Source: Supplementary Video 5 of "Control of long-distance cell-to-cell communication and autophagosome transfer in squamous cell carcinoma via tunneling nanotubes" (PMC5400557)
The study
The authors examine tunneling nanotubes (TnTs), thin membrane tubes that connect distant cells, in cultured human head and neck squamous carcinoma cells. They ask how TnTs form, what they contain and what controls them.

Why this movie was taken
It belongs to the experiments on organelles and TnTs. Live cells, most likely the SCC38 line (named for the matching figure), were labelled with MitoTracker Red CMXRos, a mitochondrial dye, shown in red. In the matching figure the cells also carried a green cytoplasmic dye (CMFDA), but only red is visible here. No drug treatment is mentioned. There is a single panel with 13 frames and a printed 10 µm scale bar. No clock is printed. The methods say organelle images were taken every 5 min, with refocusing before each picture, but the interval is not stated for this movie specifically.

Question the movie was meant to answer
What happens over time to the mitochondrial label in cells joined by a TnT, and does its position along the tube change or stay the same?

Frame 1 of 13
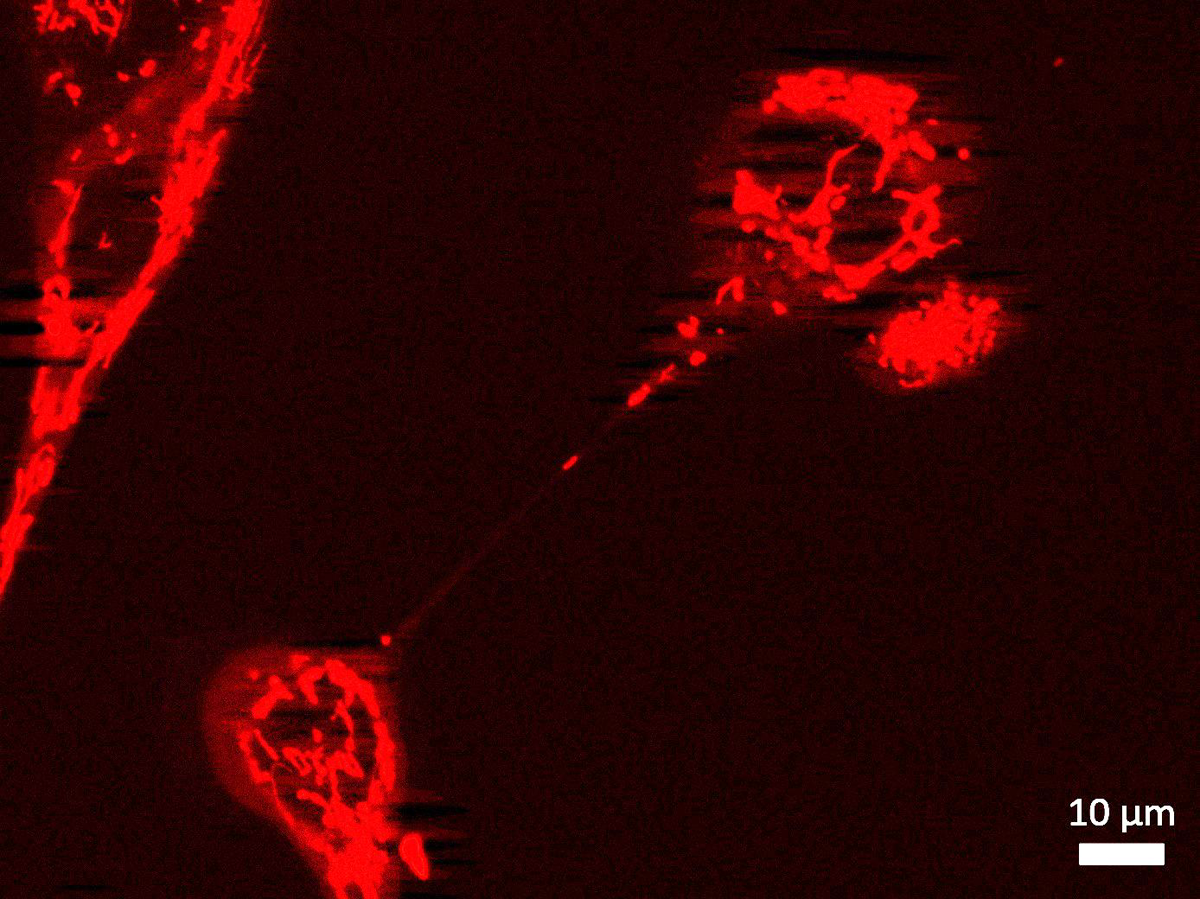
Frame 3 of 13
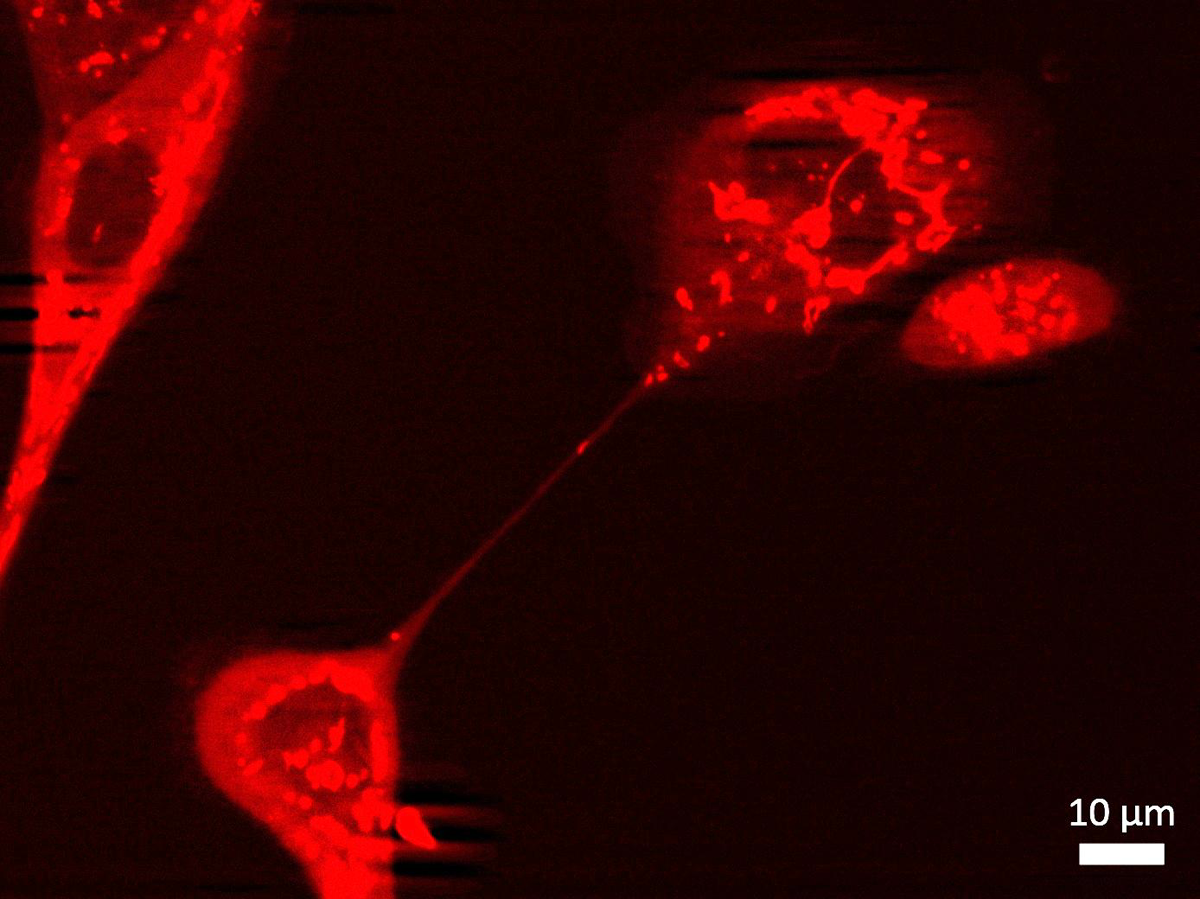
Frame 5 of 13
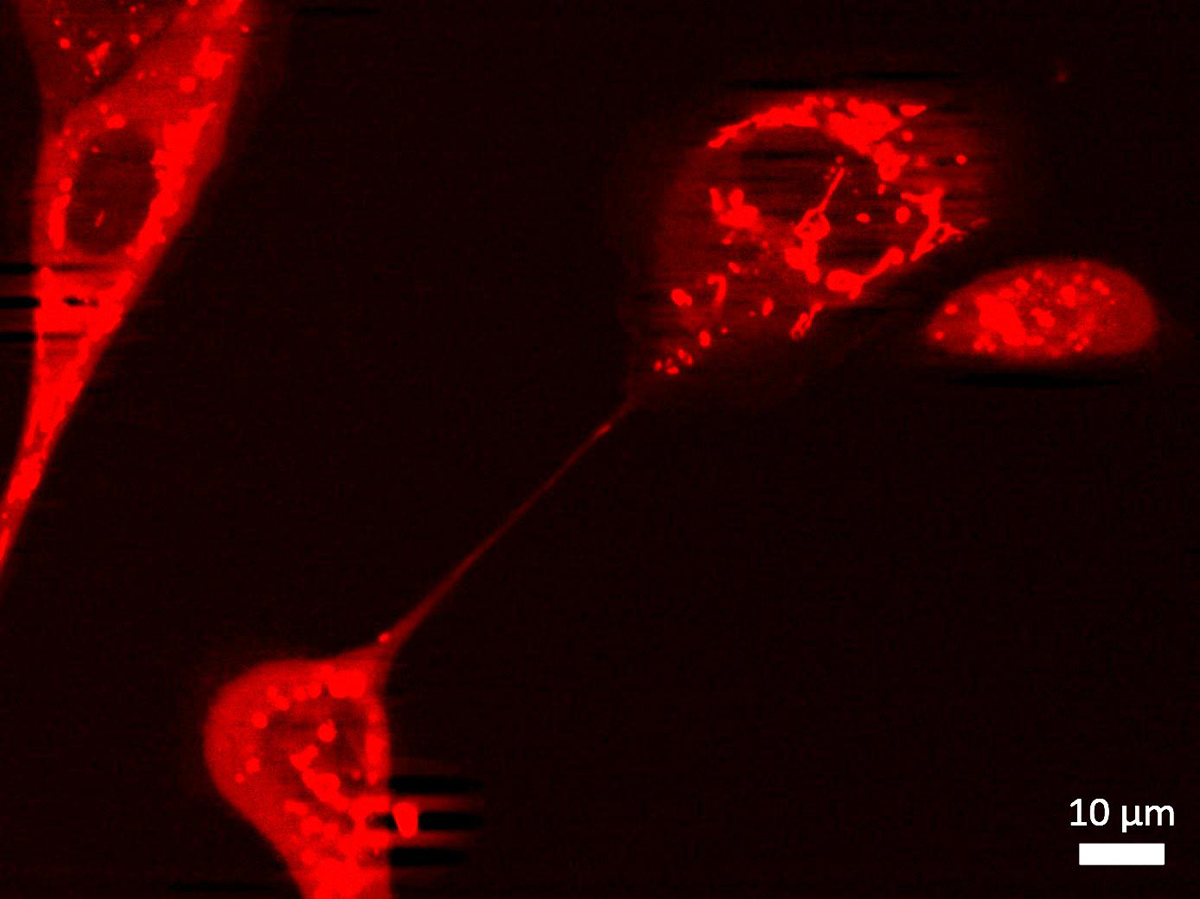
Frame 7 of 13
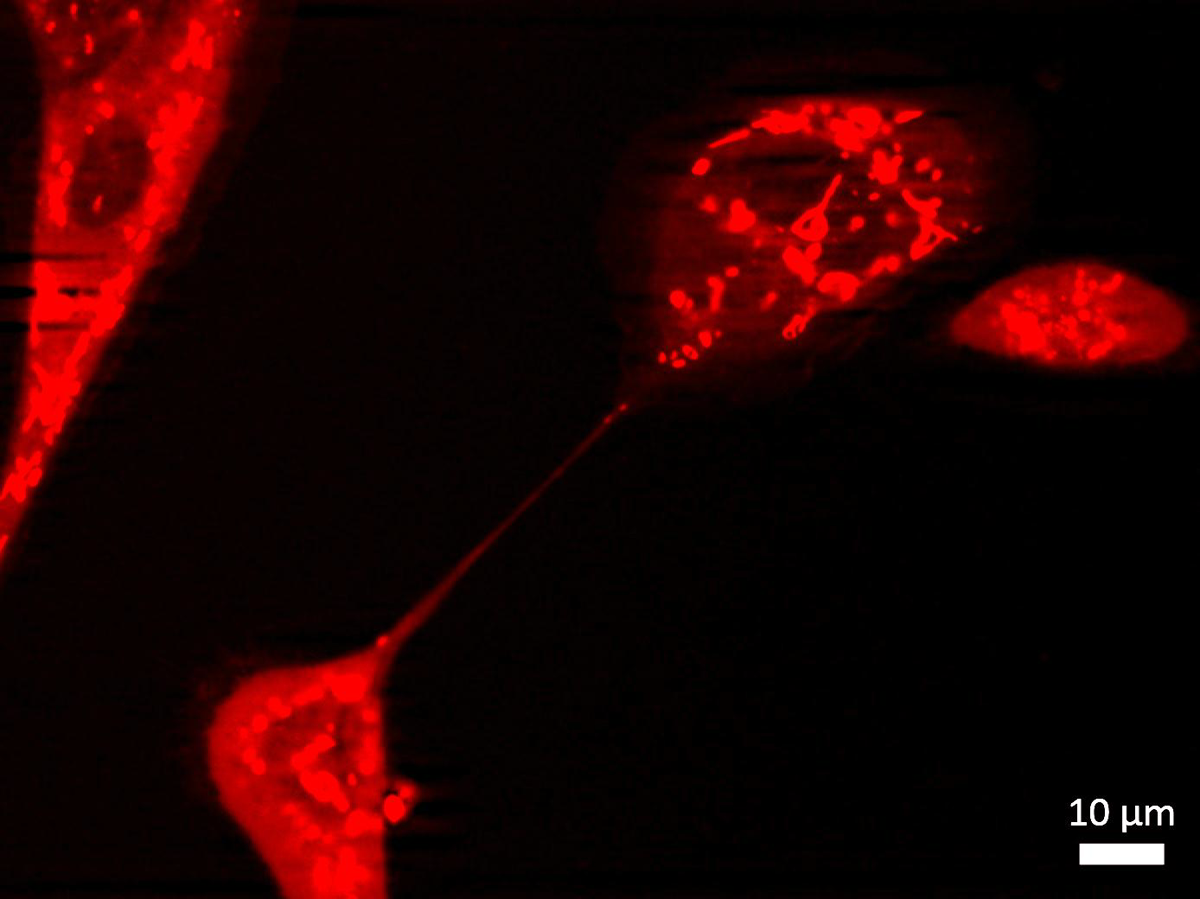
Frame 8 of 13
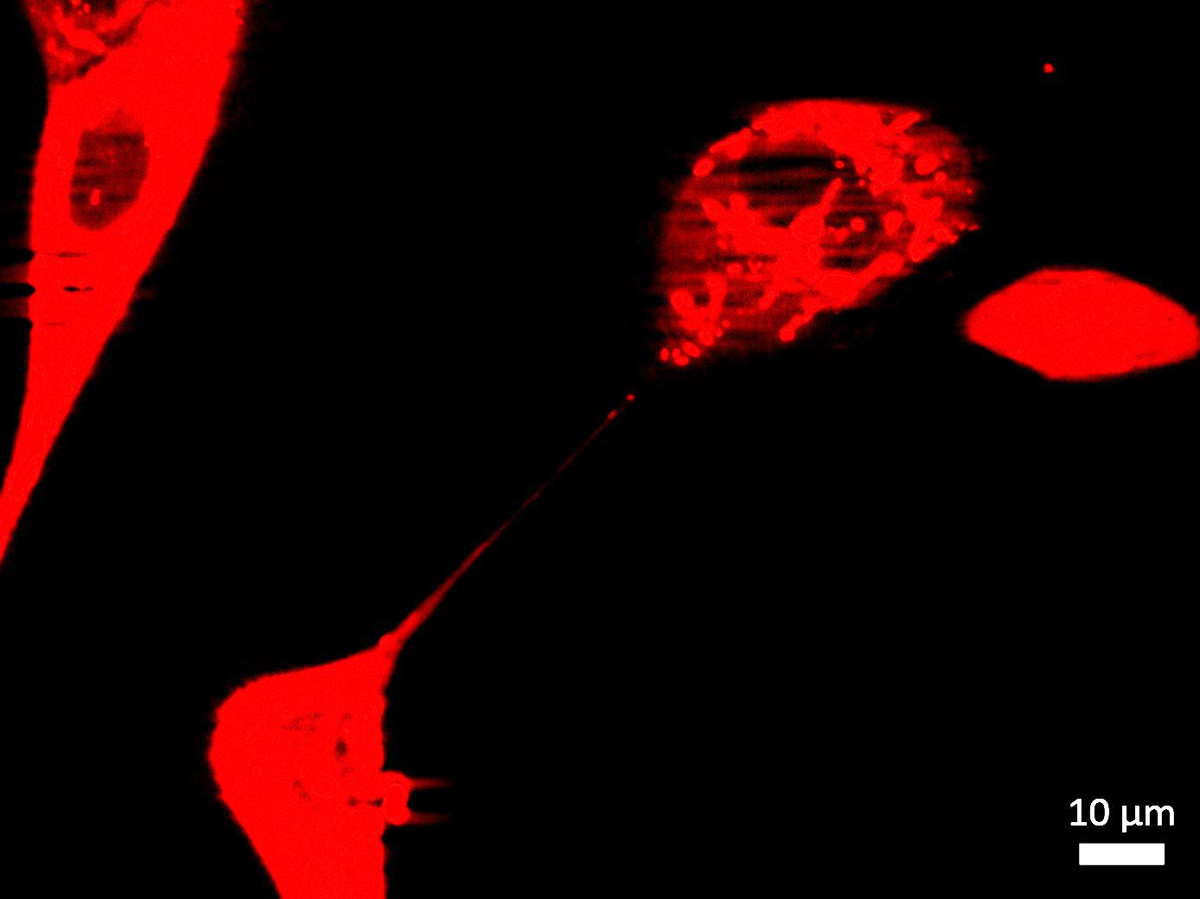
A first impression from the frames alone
Mitochondria leave the nanotube as the upper cell's tapered base becomes a broad, thin margin. Seen: in frame 1 the upper cell tapers into the tube and carries a file of mitochondria. From frame 2 a faint, broad margin occupies that base, and the file and the tube body withdraw toward the cell centre until both spots lie within the base outline in frame 12. No labelled body enters the tube from either side. Inference: the upper cell may be turning a trailing-tail-like process into a lamella-like margin, with its mitochondria cleared inward by actin retrograde flow or re-centred microtubules. The tube position of mitochondria would then reflect the donor cell's polarity more than intercellular delivery, and a single image of a mitochondrion in a tube could be mistaken for transfer. Caveat: frame 1 shows little diffuse signal, so the margin may have existed unseen.

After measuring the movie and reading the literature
Tube mitochondria drift into one cell's base
In the one tube filmed, a labelled body and a row of mitochondria crept into the upper cell in every interval for about an hour; the thin margin at that cell's base gained signal only early, partly as a display effect, and nothing shows that the margin drove the movement.

No marker in this movie can test the proposed cause. There is no membrane, actin or microtubule label, both cells carry the same dye, and only one mitochondrial tube was filmed. What can be tested is movement and outline.

The movement is real. In 12 of 12 intervals the labelled tube body moves toward the upper cell, about 4 nm/s at 5 min per frame, and becomes two spots at frame 6. The file of mitochondria at the base recedes too, its tip going from 387 to 441 px by frame 7. Of the 22.2 um by which body and cell centre approach each other, 16.4 um is movement of the body and 5.6 um is the cell shifting toward the tube. The last frame is out of order: it matches frames 9 and 10, not 12, and the paper's 60 min panel resembles frame 12.

The broad margin is only partly new. It nearly vanishes when the display background is clipped, and a thin margin surrounds the whole cell. With the box moved with the cell, the base rises from 0.06 to 0.21 of cytoplasmic signal between frames 2 and 4 while the left side goes from 0.18 to 0.21, so there is a real early gain at the base. It then falls back to 0.06-0.11. An injected margin shows that frame 1 could have revealed an f4-like base margin and did not, but the left side is weak in frame 1 as well, so that deficit is not specific to the base.

Clearance by the spreading margin is not supported. The body advances in 7 of 7 intervals after the edge has stalled. In Video 4, one lysosome enters its upper cell while the base narrows overall. That counterexample is weak: the base widens abruptly in one interval, when the lysosome also takes its largest step, and display gain varies; afterward the lysosome keeps going as the base narrows. Light or dye stress remains possible.

The warning about transfer stands only as caution. The paper cites this movie for cell-to-cell transfer at about 6 nm/s and Figure 5B shows the body nearing the upper cell. I infer that the body came from the upper cell because a file of mitochondria fills that base at the start; a recipient reading is not excluded. Movement both ways in nanotubes is published, as is inward clustering. Differently coloured cells plus a membrane marker would settle origin and base shape.

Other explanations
1. Base spreading drives mitochondrial clearance (first reader), 15%. For: early base gain f2-f4; fastest anchored body advance f3-f6 overlaps the edge advance f2-f6. Against: the body advances in 7 of 7 later intervals after the edge has stalled; base signal falls back from f5; in Video 4 a vesicle travels 294 px into its cell while the base goes from 135 to 103 px wide overall. Against that counterexample: the Video 4 base widens abruptly in one interval (f6-f7, 92 to 125 px, at all three thresholds), when the vesicle also takes its largest step, 53 px; from f7 to f13 it narrows while the vesicle travels a further 172 px. Display gain varies there, and a cytoplasmic dye may miss a thin margin. So Video 4 is weak evidence, from another organelle.
2. Light or dye stress with mitochondrial retraction and dye leakage, 20%. For: the f1 margin is weak on the left side as well as at the base, and diffuse signal rises in all cells; photodamage rounds mitochondria (PMC8161535). Against: display gain confounds intensity; body count and eccentricity show no clear trend.
3. Pure display or focus artefact, 5%. For the margin alone it explains much; against: 12 of 12 consistent displacements.
4. Directed transport to the upper cell as a recipient (the paper's reading), 5%. Not excluded: origin is unknown.

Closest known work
Nearest: PMC5400557 (source, opened): same tube and same inward movement, read as transfer; left as new here: only the file's withdrawal described in numbers, the early margin change, and the misplaced last frame. PMC11011538 (opened): uni- and bidirectional mitochondrial movement in B-lymphoma nanotubes, 28 nm/s, kinesin and myosin VI; at high nocodazole mitochondria mostly left the tubes; differs: faster, no base-shape measure. PMC5793800 (opened): Miro/TRAK2 control perinuclear accumulation in fibroblasts; no tubes. PMC8161535 (opened): light makes mitochondria swell and round; no tubes. PMC6341166 (opened): MitoTracker puncta cross a tube into the opposed cell. PMC10598779 (opened; matched words only in its references). PMC7407199 and PMC6450976: search results only.

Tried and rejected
Substrate debris as drift mark: too noisy. Lower-cell spot as anchor: itself shifts 46 to 81 px, so image-frame values are given too. Fixed base box: late values mostly cell motion, so my earlier '4.5-fold against 1.6-fold' comparison is replaced by the box moved with the cell (base/cytoplasm 3.4-fold, side 1.2-fold, f2-f4, then falling back). Flank boxes in f1: contaminated by the file and dark bands. Base-width thresholds failed in clipped frames. Outline gap in f1 (left 8.1, right 5.8 um) is near noise on the left, so it is not used as proof that the margin was present. My earlier statement that the Video 4 base never broadens was wrong for f6-f7. Mitochondrial count and shape: no usable trend. Video 4 tracking lost the vesicle after f13. Literature search for lamellar clearance of mitochondria found no direct match.

